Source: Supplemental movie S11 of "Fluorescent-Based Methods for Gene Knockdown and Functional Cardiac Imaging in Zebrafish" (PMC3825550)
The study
The authors inject zebrafish eggs at the 1–4-cell stage with a morpholino against cardiac troponin T (tnnt2a), together with a control morpholino carrying the red fluorophore lissamine. They use the lissamine fluorescence of each living embryo to estimate how much morpholino it received, and examine the heart.

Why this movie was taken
It belongs to a set of control and tnnt2a-morpholino embryos with different lissamine levels. This embryo received the high dose (10 µM) of tnnt2a-MO2, which blocks translation, and had an intermediate lissamine signal. Embryos are from the poorly pigmented nacre line, 60 h post-fertilization. The movie is a single bright-field view of the pericardial area on an inverted microscope; no fluorescence is shown, so grey levels do not report any marker. There are 112 frames of 692 by 520 pixels; the frame interval and scale are not stated for this movie (bright-field recordings in the study generally lasted 15 s).

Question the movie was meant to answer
What do the shape and motion of the heart look like in an embryo with this dose of tnnt2a morpholino?

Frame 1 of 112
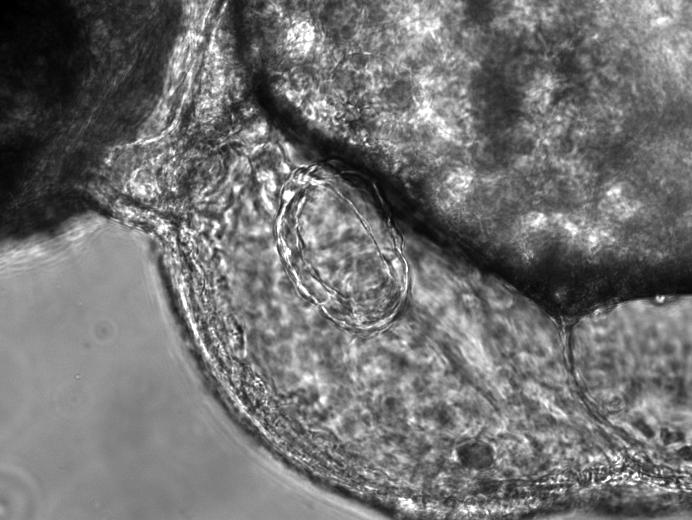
The zebrafish heart at 60 h is normally a looped two-chambered pump: the atrium receives venous blood and fills the ventricle, which ejects into the outflow tract. Its muscular myocardium surrounds an endocardial lining, with extracellular cardiac jelly between them. Each beat depends on calcium binding the troponin complex on the thin filaments; Tnnt2a anchors that complex to tropomyosin. In earlier work, losing Tnnt2a disrupted sarcomere assembly and produced a silent heart, with pericardial oedema following. Here a high dose of translation-blocking morpholino tests how far shape and motion fail in an embryo with an intermediate lissamine reading, which estimates morpholino uptake rather than remaining protein.

In this embryo the pericardial cavity looks swollen, its thin wall bulging outward between the head and the opaque yolk, consistent with fluid accumulating when circulation is poor. One oval chamber lies against the yolk, small for the space around it. Its two nested contours are probably myocardium outside and endocardium inside, separated by a clear, jelly-like gap. No packed blood cells are evident in the lumen, and a second chamber cannot be clearly distinguished, so I cannot say whether this is ventricle or atrium. One frame could equally catch a beating heart, so contraction remains undetermined.

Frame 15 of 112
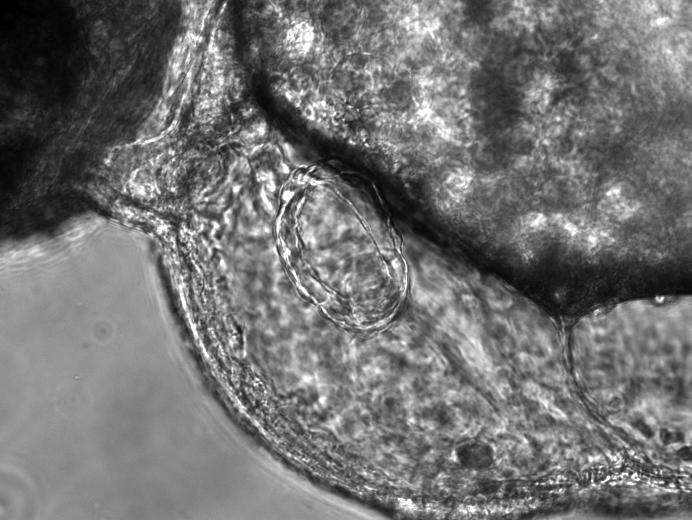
The heart is almost, but not completely, still. To the eye its wall, lining and lumen keep the same outline, with no emptying or refilling. Yet the wall at the chamber's head-side end swings out and back by only about 0.2% of the chamber's width, and by frame 15 has returned to the position it held near frame 4. The yolk and the outer pericardial wall show no such swing, so it arises within the heart rather than from the slight drift of the whole embryo.

Control embryos from the same set complete a beat about every nine frames, if the frame interval is the same. A full swing in about eleven frames could therefore be one very weak beat, although a single repeat does not yet establish a rhythm. In tnnt2a mutants, calcium waves still crossed hearts that had stopped contracting [PMC6918781], so a working pacemaker would be no surprise; bright-field cannot show it. The swollen pericardium is unchanged, as expected for fluid that built up over many hours.

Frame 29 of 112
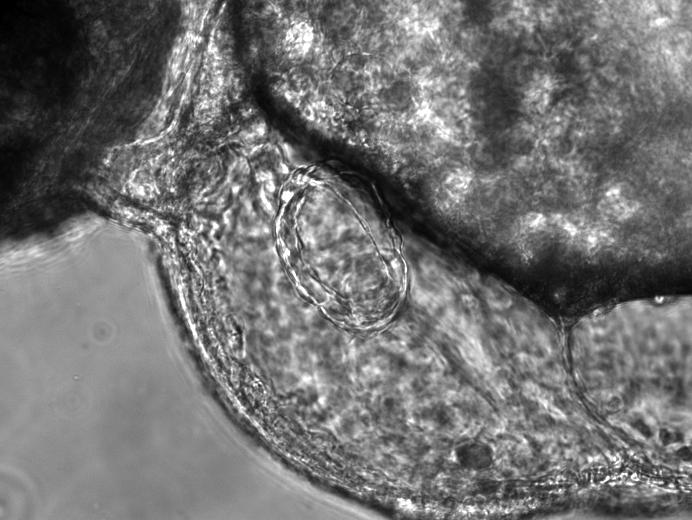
The heart keeps a faint rhythm without pumping. The head-side end of its wall swings again, turning near frames 15 and 26, the same eleven-frame spacing and the same tiny excursion as before. The repetition makes a regular, extremely weak beat likelier than chance movement. It is slightly slower than the roughly nine frames per beat of control embryos, again assuming the same frame interval.

Most of the chamber wall shifts with it, but less than the head-side end does, so the movement is partly a rocking of the whole chamber and partly a local flexing. The visible wall may itself be contracting, or contracting muscle outside this plane may be tugging it. Either way, some cardiomyocytes probably still shorten, while the lumen does not visibly narrow. That fits a loss of Tnnt2a that is severe but not necessarily complete in every cell.

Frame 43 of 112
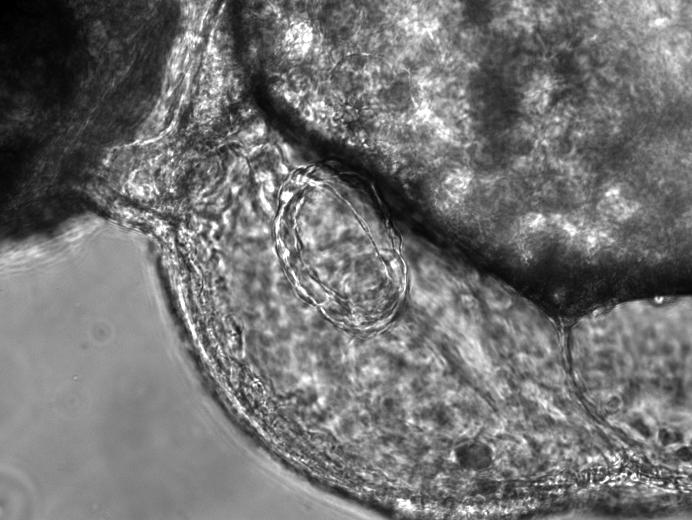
The heart's weak rhythm continues, turning near frames 31, 37 and 42, with the excursion still only about 0.2% of the chamber's width. The beat is regular, so what this heart lacks is force, not timing. Nothing suggests that it moves blood: the lumen neither empties nor fills.

The surroundings agree. Small rounded, dark cells near the junction of the pericardium and yolk, away from the head, wobble slowly and shift by only a small fraction of a cell diameter, without streaming or a clear pulse at the heart's rhythm. If they are blood cells, which bright-field alone cannot establish, they are stagnant, as expected without an effective pump. Zebrafish do not need circulation for early development [PMC12289310], because oxygen reaches the tissues by diffusion, so the lack of visible pumping does not mean the embryo is dead; the faint rhythm itself argues that this heart is alive.

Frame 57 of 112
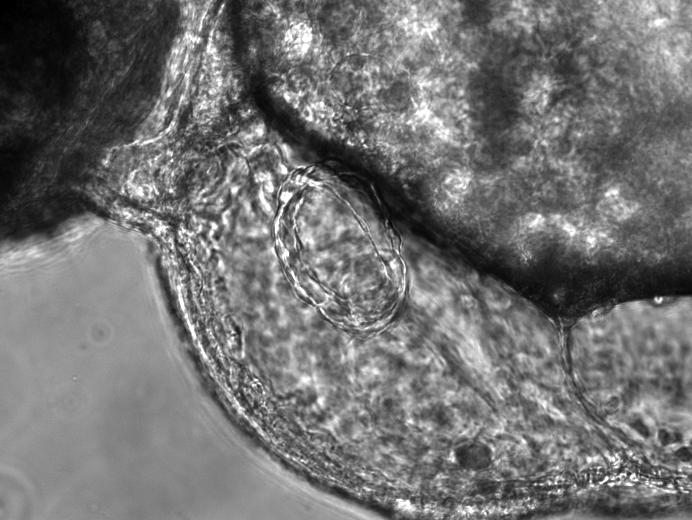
The heart has kept its faint rhythm to the midpoint of the recording, with swings turning near frames 47 and 53 and no growth or decline in size. Five cycles have now passed at about eleven frames each, compared with roughly six for a control embryo if the frame interval is the same. Its wall, inner lining and jelly-like gap keep the same arrangement to the eye, and the dark cells near the yolk are not carried away.

A rate close to the control's with almost no excursion suggests that the pacemaker is probably still firing and that the defect lies mainly in the contractile machinery. Some Tnnt2a may remain in some cells, enough for a trace of shortening but far too little to pump. The intermediate lissamine reading therefore accompanies a severe, though not total, loss of function in this embryo. This movie alone cannot show how much protein is left, or exclude an off-target or toxic effect of the high dose.

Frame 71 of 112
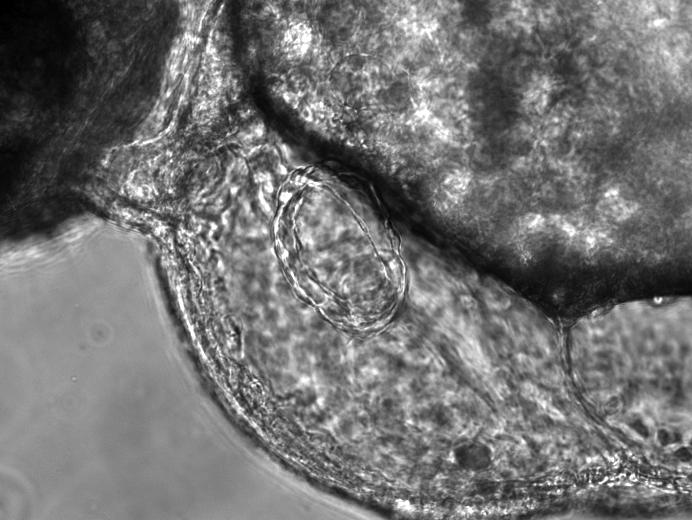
The weak heartbeat continues, turning near frames 59, 64 and 70, still without visible emptying or filling of the chamber.

A faint band running from the chamber's far end toward the junction of pericardium and yolk moves with it, at the same rhythm and with an even smaller excursion that fades along its length, while the membrane at that junction stays still. The shared beat makes the band probably heart tissue, a stretched inflow region or atrium, or something attached to it, rather than an unrelated fold of the pericardial wall. Hearts in swollen pericardia often become elongated in this way. If so, the oval chamber is more likely the ventricle, although a second chamber is still not resolved and the band could be passively pulled. In other work, hearts lacking Tnnt2a and contraction also lacked valves and trabeculae [PMC10801847], so this heart's simple oval shape may partly be a consequence of its weakness. This short recording cannot separate that from a direct effect of losing Tnnt2a.

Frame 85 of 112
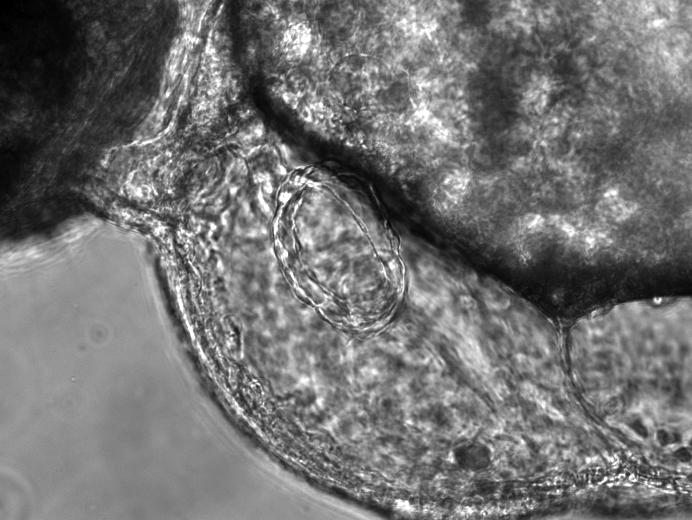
The heart goes on beating at the limit of detection, turning near frames 75 and 81, with the same spacing and size as before. The open lumen neither empties nor fills visibly, because opposite walls move mostly together rather than toward each other.

The clear gap between the two contours keeps its visible width. If it is cardiac jelly, as seems likely, it is hardly being squeezed. In a normally beating heart, the contracting myocardium would press the jelly and endocardium inward with every stroke. Here the layers probably hold their shape mostly passively, supported by the hydrated matrix and the fluid in the lumen. The heart has therefore built a layered wall, and apparently a rhythm, without effective pumping, which fits a failure of the contractile machinery rather than a failure to form a heart, although bright-field cannot show how far the sarcomeres have assembled.

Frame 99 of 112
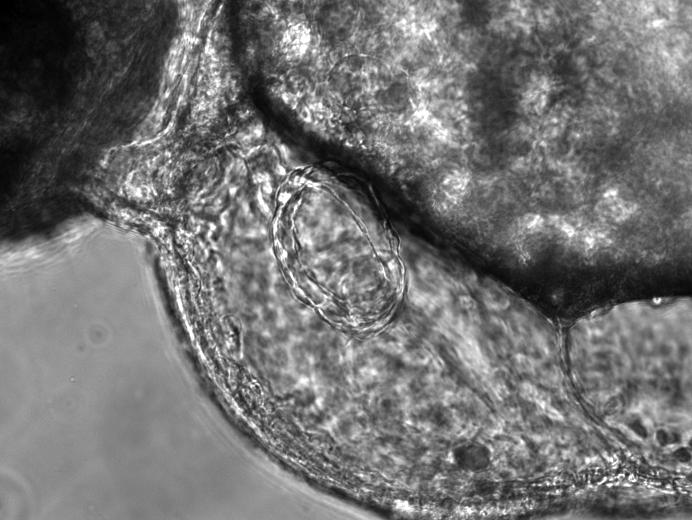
The heart keeps its faint, even beat close to the end of the recording, turning near frames 86, 92 and 97. Nine cycles have now passed, all ten to twelve frames long, where a control heart would have completed about eleven if the frame interval is the same. Such regularity fits a pacemaker that still drives the heart.

A single dark, rounded body near the outer pericardial wall, probably a cell, keeps its place to the eye and is at most rocked by a barely detectable amount at the heart's rhythm. A strongly beating heart would be expected to stir the fluid and rock anything loosely held there, so this supports the near absence of mechanical output, though the body may be attached to the wall. For this embryo, an intermediate lissamine signal at the high dose goes with loss of all visible contraction but not of the last trace of movement. Whether less morpholino leaves a stronger beat needs the sibling embryos.

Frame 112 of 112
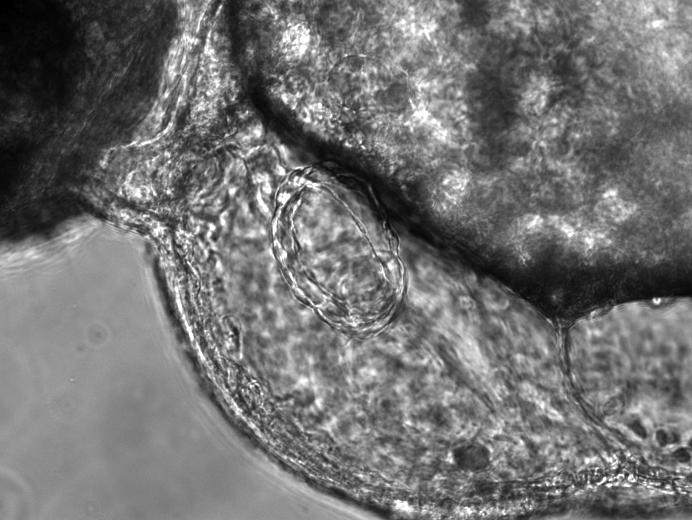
The heart ends the recording as it began, beating so weakly that it looks still. Its last swings turn near frames 102 and 108, completing about ten regular cycles over the movie, and the wall, inner lining and open lumen have kept their outline throughout. The dark cells near the yolk have not streamed away.

For this embryo, the answer is a small, simple oval chamber with a layered wall, in a swollen pericardium, with no contraction visible to the eye and a residual rhythmic movement of about 0.2% of the chamber's width. The most likely cause is that blocking tnnt2a translation left the thin filaments with too little troponin T to build or activate enough working sarcomeres, while fluid accumulated over the preceding hours. The persistent rhythm and the wall's crisp, translucent layers make a selective contractile failure more likely than a dying heart. Bright-field cannot prove calcium activity or the amount of protein lost, nor tell whether this wall contracts or is tugged by muscle out of view.

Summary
A zebrafish heart pumps when calcium binds troponin on the thin filaments, letting sarcomeres shorten. Tnnt2a anchors troponin to tropomyosin, so its loss should weaken or stop both chambers. Here the heart looked silent from frame 1 to frame 112, but it was not completely so: the chamber moved about ten times, every ten to twelve frames, by at most about 0.2% of its width. Control hearts from the same set beat about every nine frames, so if the frame interval is the same, a control would have beaten 12 or 13 times. The movement was strongest at the head-side end of the wall, was shared by a faint band toward the yolk, and was absent from the yolk and the outer pericardial wall. The open lumen and the two nested contours, probably myocardium and endocardium separated by cardiac jelly, kept their outline. Dark, rounded cells near the yolk did not stream; the whole embryo drifted slightly, carrying heart and yolk together. The pericardium was swollen throughout, so its fluid collected before the recording, probably because circulation failed. Contractile failure with a preserved rhythm is the likeliest explanation, but bright-field cannot show sarcomeres, calcium or remaining Tnnt2a.

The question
At this dose, the heart shows a small, simple oval chamber with a layered wall inside a swollen pericardium, no contraction visible to the eye, and a faint regular movement that appears only on measurement. Every frame was compared, so a missed larger twitch is very unlikely. The movie cannot say whether the visible wall itself contracts or is tugged by muscle out of view. It answers shape only partly: the shared movement makes the band probably stretched inflow or atrium and the oval chamber more likely the ventricle, but the second chamber and looping are not resolved. One embryo cannot show how contraction depends on lissamine level, or that the defect is specific to tnnt2a; that needs the sibling and control movies.

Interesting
First, the rhythm persists at nearly the control pace while its excursion is almost lost. The pacemaker may still fire, as calcium waves do in arrested tnnt2a mutant hearts [PMC6918781], with a few cardiomyocytes shortening on residual Tnnt2a. Confidence is high for a rhythmic movement confined to the heart, moderate for residual contraction. Calcium imaging with fast, high-magnification recording of both chambers, and measurement of Tnnt2a protein, would test this.

Second, the two wall contours are separated by a wide, clear gap. Cardiac jelly may have persisted or expanded without effective beating; an oblique optical section could also widen it. Confidence is low to moderate. Labelling myocardium, endocardium and hyaluronan, with stage-matched controls, would test this.

Third, a thin membrane, probably the rear wall of the pericardium, spans from yolk to outer body wall, with another clear space and a cluster of dark, rounded cells beyond it, while the lumen shows no packed blood. Oedema may extend into the yolk sac, and blood may have pooled upstream of the failing heart. Confidence is moderate for the separate space and low for the rest, since the cells are unidentified. A gata1 reporter would identify erythrocytes, and a vessel reporter would show whether they lie inside a vein.

